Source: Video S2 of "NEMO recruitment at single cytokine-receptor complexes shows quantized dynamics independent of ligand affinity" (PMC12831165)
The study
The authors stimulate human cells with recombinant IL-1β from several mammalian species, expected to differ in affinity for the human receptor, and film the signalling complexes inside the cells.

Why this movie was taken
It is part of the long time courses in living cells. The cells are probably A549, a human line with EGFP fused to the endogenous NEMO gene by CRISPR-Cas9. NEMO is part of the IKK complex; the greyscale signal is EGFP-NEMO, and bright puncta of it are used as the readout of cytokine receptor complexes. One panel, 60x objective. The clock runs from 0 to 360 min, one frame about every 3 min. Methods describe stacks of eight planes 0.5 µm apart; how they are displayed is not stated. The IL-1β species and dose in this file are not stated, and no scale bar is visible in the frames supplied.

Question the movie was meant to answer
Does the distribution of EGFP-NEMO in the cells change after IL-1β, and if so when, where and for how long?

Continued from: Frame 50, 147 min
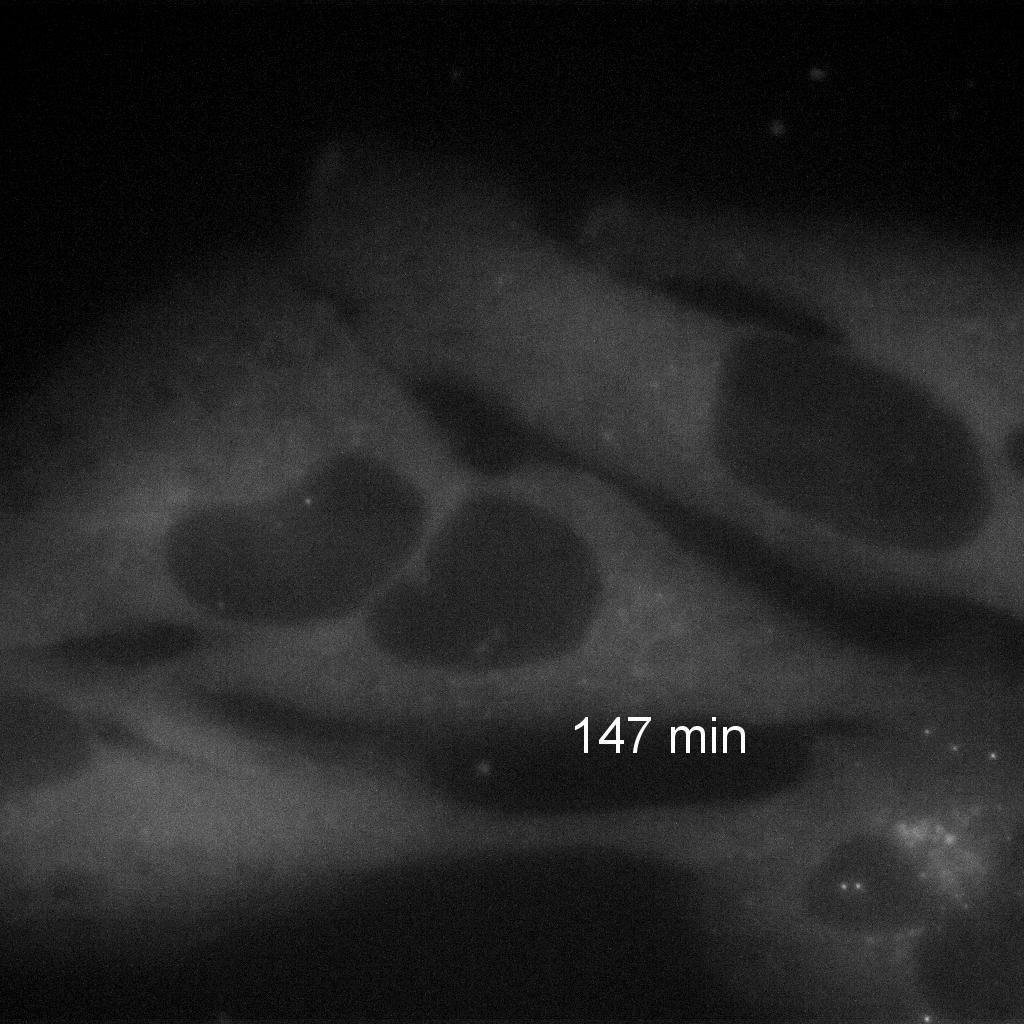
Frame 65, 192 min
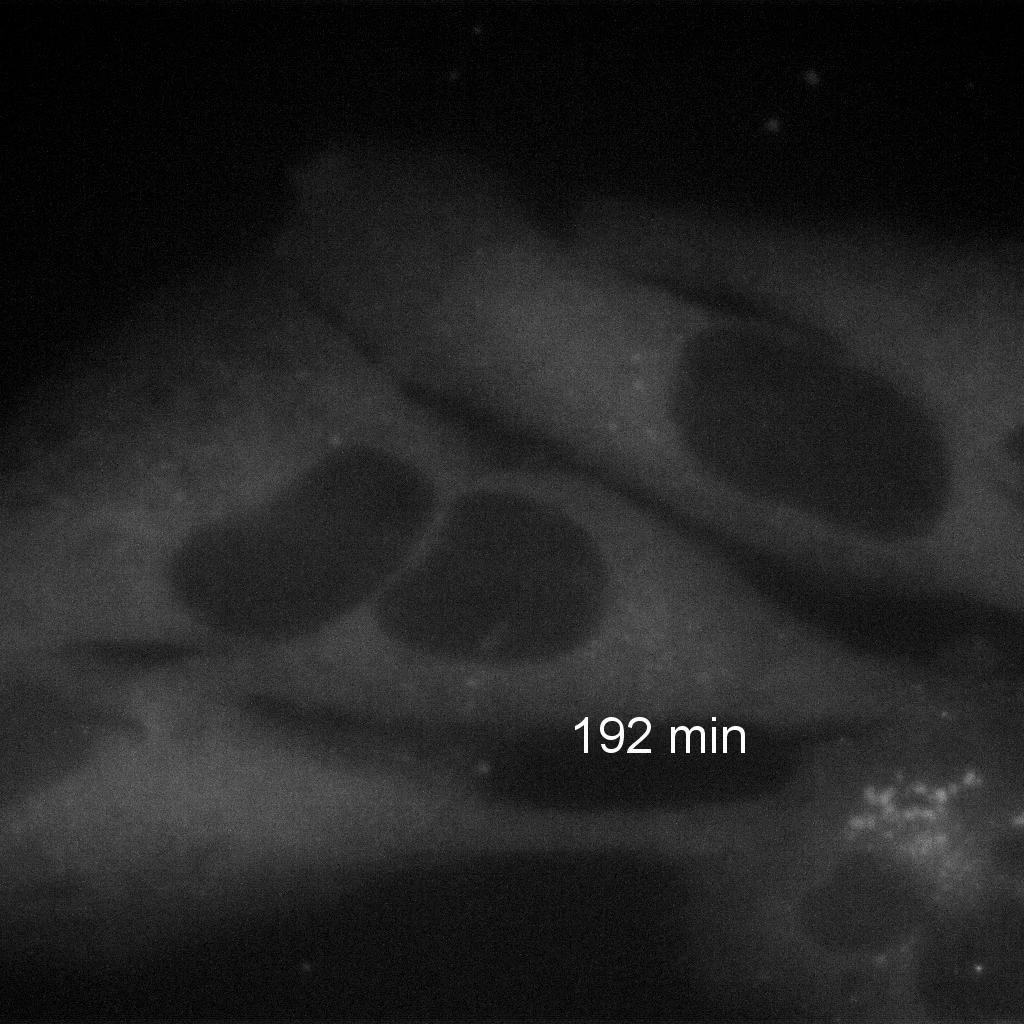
The lower-right cell reorganises its internal pool instead of clearing it. Between 150 and 153 min curled, beaded strands appear between the soft perinuclear patch and the cell's upper margin, while the patch itself stays in place with no loss of signal. They therefore did not simply unfold from the patch; organelles more likely moved in or rose into the sampled depth within that one step. The strands then change more slowly, straightening, realigning and breaking into a chain of blobs by 192 min. Tubular endosomes or lysosomes carrying ubiquitinated cargo could look like this, but so could mitochondria, either binding NEMO or autofluorescent. A focus change may have helped reveal them, but their continued reshaping suggests dynamic organelles.

The two spots over this nucleus merge at 150 to 153, reappear as a close pair and fade by about 168 min; such merging and loss fits mobile membrane complexes better than centrosomes. A few sharp spots still come and go near the margin, so recruitment probably continues at a low level. The other cells show only sparse, faint puncta and no second wave, and nuclei stay dim.

The upper cell's nucleus slides back the way it had come, by about an eighth of its length, while that cell's outer margin hardly moves, so the nucleus is probably shifting inside a spread cell rather than travelling with a migrating one.

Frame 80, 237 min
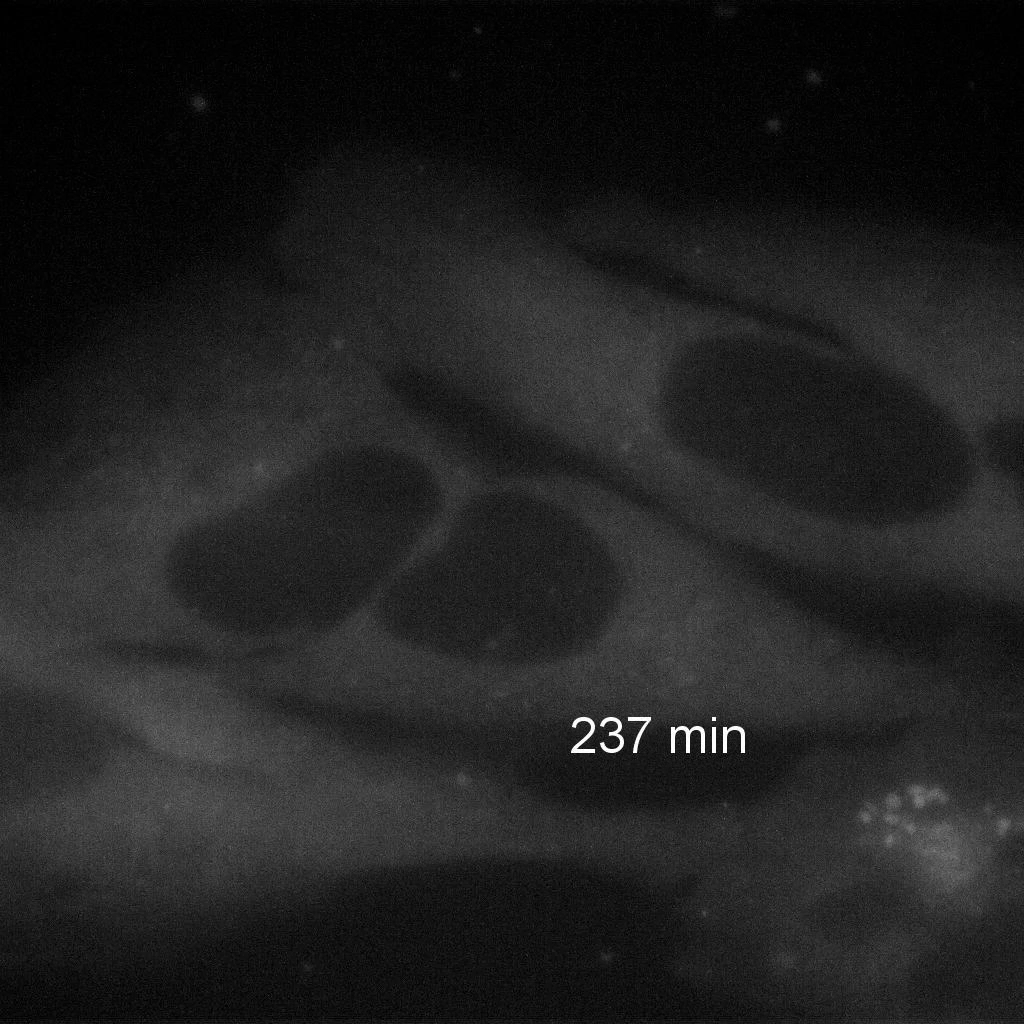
The lower-right cell is breaking its internal pool into separate round compartments. The chain of blobs is still crowded at 198 min, loosens by 207 to 216, and by 222 to 237 leaves fewer, well-separated round bodies on the outer side of the soft patch beside the nucleus. That patch lies where a cluster stood before the response, so the compartments may be long-standing lysosomes or late endosomes, with or without receptor complexes delivered to them; fission, fusion or both could round them up. The rounding makes this reading likelier than mitochondria, though stressed mitochondria can also fragment. NEMO may be bound to ubiquitin on these membranes or be awaiting degradation, but lysosomal autofluorescence remains possible. This nucleus blurs, so focus may contribute to the soft patch.

The other cells show no second wave, only sparse, faint puncta. Their cytosolic NEMO persists, so loss of NEMO itself is unlikely to explain the quiet; lasting feedback or too few available receptors fits better. Nuclei stay dim, and the upper cell's nucleus lengthens slightly, probably as the cell spreads.

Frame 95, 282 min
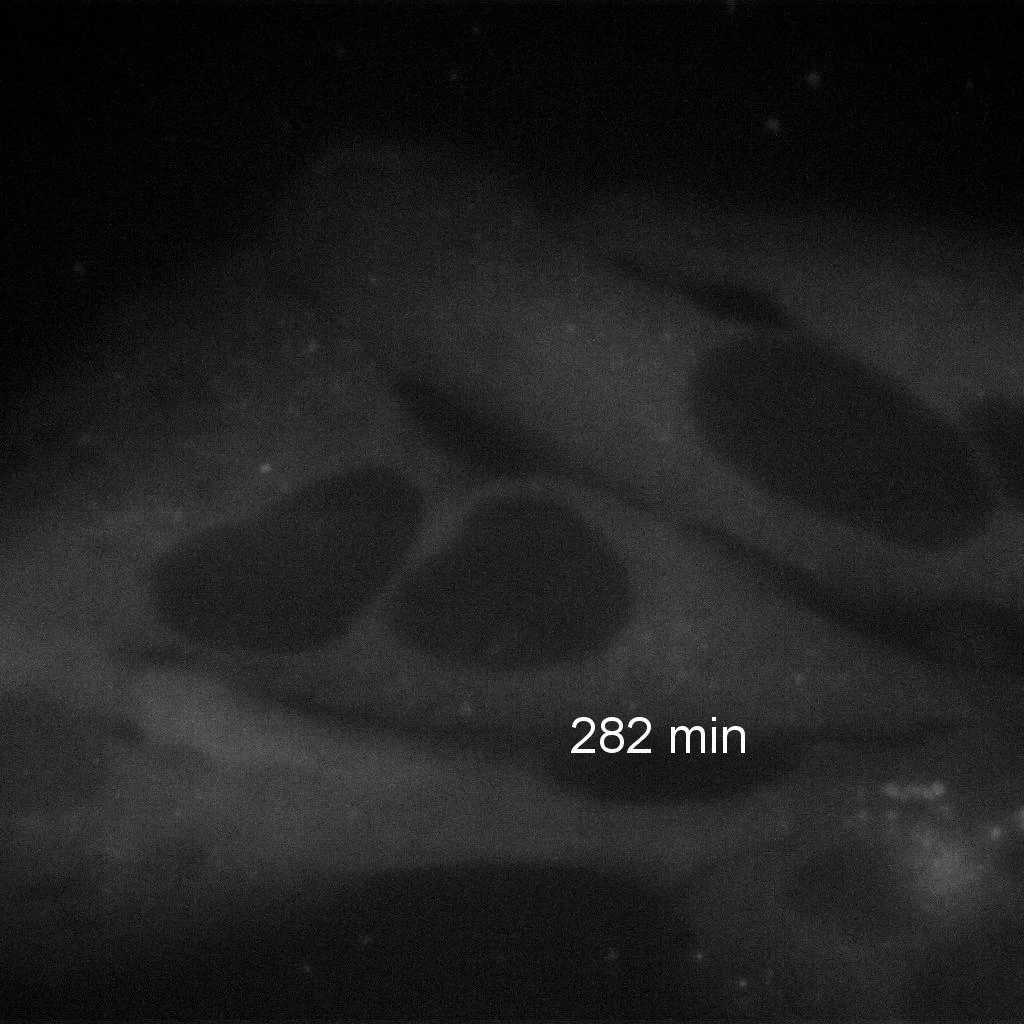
The lower-right cell keeps redistributing its internal pool and is losing part of its signal. Its round bodies spread into a loose ring and swap positions from 246 to 258 min, so they are still mobile compartments, probably late endosomes, lysosomes or autophagic vesicles carried on microtubules. From about 267 min fewer stand out, and by 282 a short row and some faint bodies remain beside the persistent soft patch; measured against the cytosol, the signal here has fallen by about half since 246. Degradation of their cargo or removal of ubiquitin would release or destroy NEMO, but movement out of focus or beyond the edge of the field could also explain the drop.

The other cells show no second wave, and nuclei stay dim. Most of their spots are isolated and brief, but one, close to the left-hand paired nucleus, brightens around 240 min and stays almost in place to 282. It is probably a single vesicle or a long-lived assembly, not a returning response.

The upper nucleus shifts and elongates, while the paired nuclei move slightly apart; one briefly bears a small bump from about 255 to 270 min. Outer cell margins move little, so cytoskeletal forces are probably moving and deforming nuclei inside spread cells.

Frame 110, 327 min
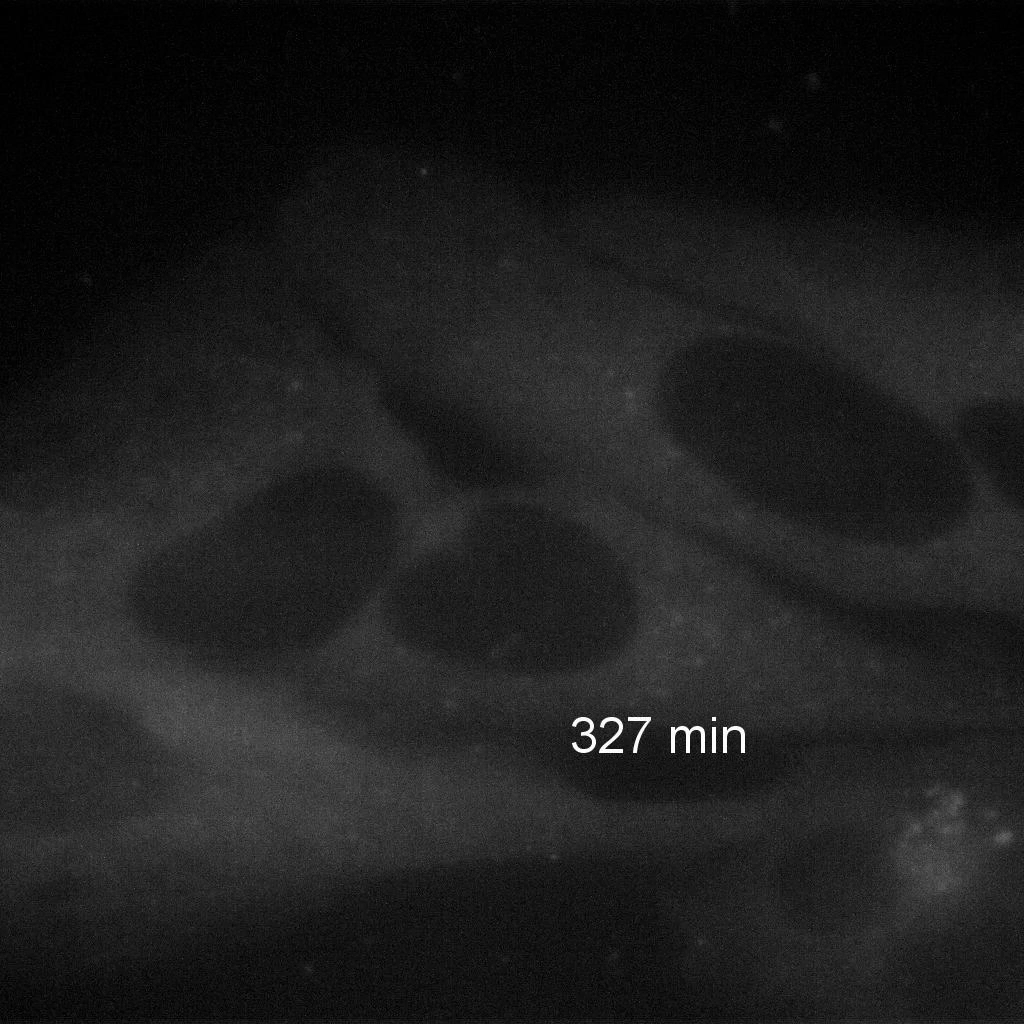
The lower-right cell keeps its internal pool and packs it more tightly. The bodies that had thinned to a short row at 282 min are numerous again at 288, although the signal relative to the cytosol recovers only partly. They then rearrange from frame to frame into a compact cap over the soft patch by about 306 to 327, while one or two stay apart on its outer side. Late endosomes, lysosomes or autophagic vesicles moving on microtubules would do this; movement in and out of focus probably explains part of the dip at 282, and genuine loss may explain the rest.

The cell with the paired nuclei shows faint, grainy spots beside its right-hand nucleus throughout, with no sharp onset. They could be weak renewed recruitment or ordinary vesicles, but are far below the first response. The single lasting spot near its left-hand nucleus persists to about 312 min, then moves off or fades. Other sharp spots are fleeting, and nuclei stay dim.

The upper nucleus slides back slightly and the slit above it narrows as cells spread.

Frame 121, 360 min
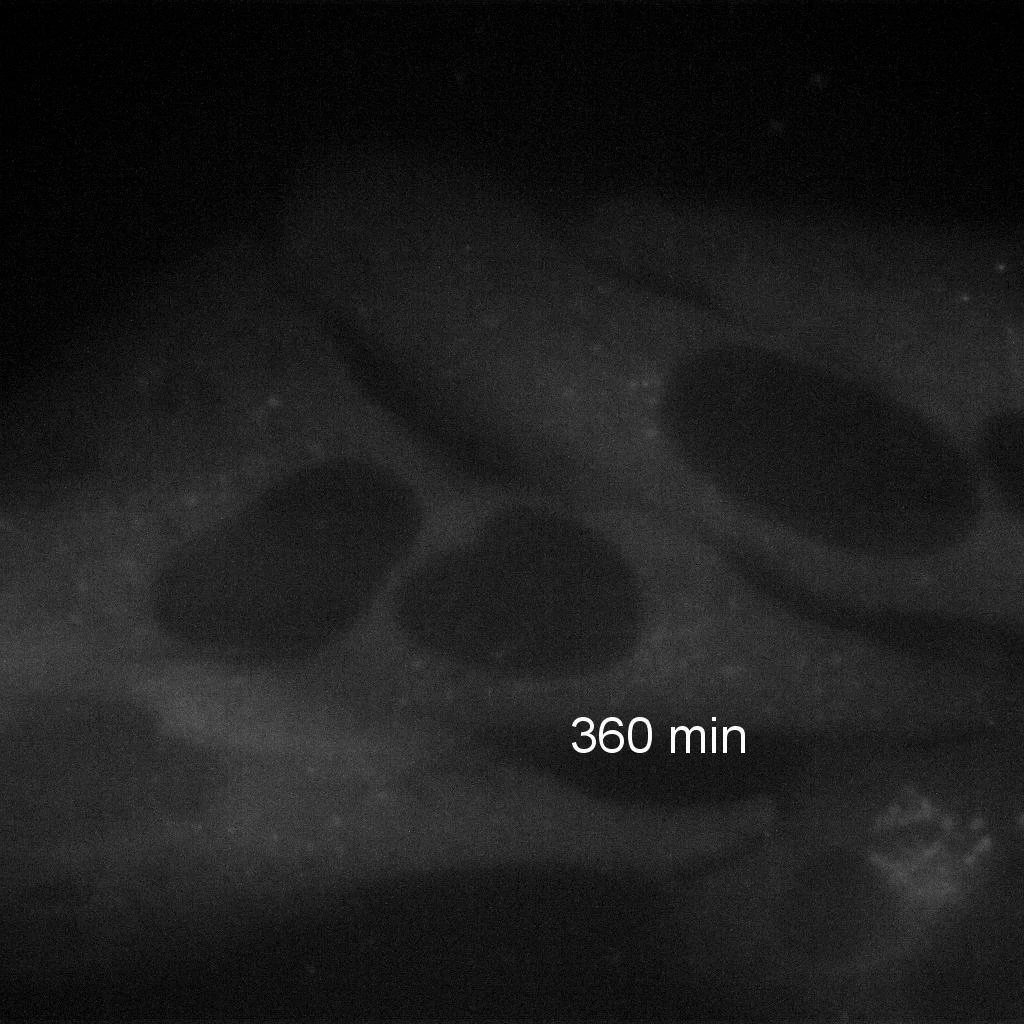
The lower-right cell still holds its internal pool at the end of the recording, and again loosens it. The compact cap spreads into separate bodies by 342 min, draws into an arc by 348, and by 360 includes short, curved strands over and around the soft patch. The compartments therefore alternate between gathered and dispersed. Late endosomes or lysosomes moving both ways on microtubules and forming tubules could do this, although the strands keep mitochondria or autofluorescence possible.

The other cells show faint spots, including a small group beside the upper nucleus that builds from about 333, but no second wave. NEMO recruitment was thus mainly one early burst, greatest near 24 to 30 min and largely over by about 100, with a longer-lived internal pool in one cell. That pool sits where a cluster stood before the response, so its NEMO content and signalling are unknown. Nuclei stay dim.

The slit above the paired nuclei narrows as cells spread and the left nucleus moves toward its partner. The lower-left cell's tip separates from the lower-right cell, probably by retraction.

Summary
NEMO, the ubiquitin-binding subunit of IKK, normally moves freely in the cytosol. From other work, IL-1 receptor complexes build ubiquitin chains that capture NEMO and activate IKK (PMC9889916). At 0–9 min the cells, probably A549, hold diffuse cytosolic NEMO, dim nuclei and some perinuclear spots that are probably pre-existing vesicles. From 12 min sharp, dispersed puncta appear: about 50 at once in the lower-right cell, fewer and more gradually in its neighbours. Some last 15 min or more, as stable receptor assemblies would. Bright puncta peak at about 24–30 min in all cells, fall to about half by 54 and are mostly gone by 102, probably through deubiquitination and receptor internalisation. Meanwhile the lower-right cell's perinuclear cluster, present from the start, is joined by a second group by 51 min, perhaps as complexes enter endosomes. No second wave follows. This cell's internal pool persists to 360 min, changing between patches, strands and round bodies and losing some signal after about 246. The cytosolic signal falls by about 40%, nuclei in step, so bleaching is the likeliest cause.

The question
Yes, EGFP-NEMO changes distribution, from diffuse to punctate. The change starts between 9 and 12 min and is plain at 18 min, in dispersed sites that fit receptor complexes at the plasma membrane. Dispersed recruitment is strongest at about 24–30 min, half gone by 54 and nearly over by 102; one cell keeps a perinuclear pool to 360 min, at the site of a cluster seen before the response. Nuclei stay dim throughout. The movie answers clearly for when and how long in these few cells, but only partly for where and why. It has no membrane or organelle marker, unstimulated control, stated ligand species or confirmed addition time, so affinity effects cannot be judged. A jump of the field at 9 min, repeated in the companion film, suggests when ligand was added.

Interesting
1. The lower-right cell responds faster and more densely than its neighbours, with three to four times as many bright puncta at 12 min but less than twice as many by 30, although its diffuse NEMO is no brighter and it is only partly in view. Receptor or adaptor number, rather than NEMO supply, may set response speed and size. The difference is clear, its cause a guess. Test: measure surface IL-1R1 and MyD88 per cell, then count puncta.

2. The same cell keeps a mobile perinuclear pool for hours after dispersed puncta fade. A cluster stood there before the response, and in the companion film similar clusters visible at time zero last for hours as round bodies, so old, autofluorescent organelles may supply much of it; endosomal signalling or NEMO awaiting degradation could add to it. Persistence is clear; identity is uncertain. Test: image untagged parental cells, label ubiquitin, EEA1, LAMP1, LC3 and mitochondria, and block endocytosis.

3. The cells show no second wave for over four hours. Lasting feedback, receptor loss or exhausted ligand could explain this; in mesangial cells, earlier IL-1 blunts IκBα loss on restimulation (PMC4673611). The absence is fairly sure in this small field, though dimming lowers sensitivity. Test: restimulate with fresh IL-1β or TNF, with and without A20. A TNF response without an IL-1 response would point to receptor-specific loss.

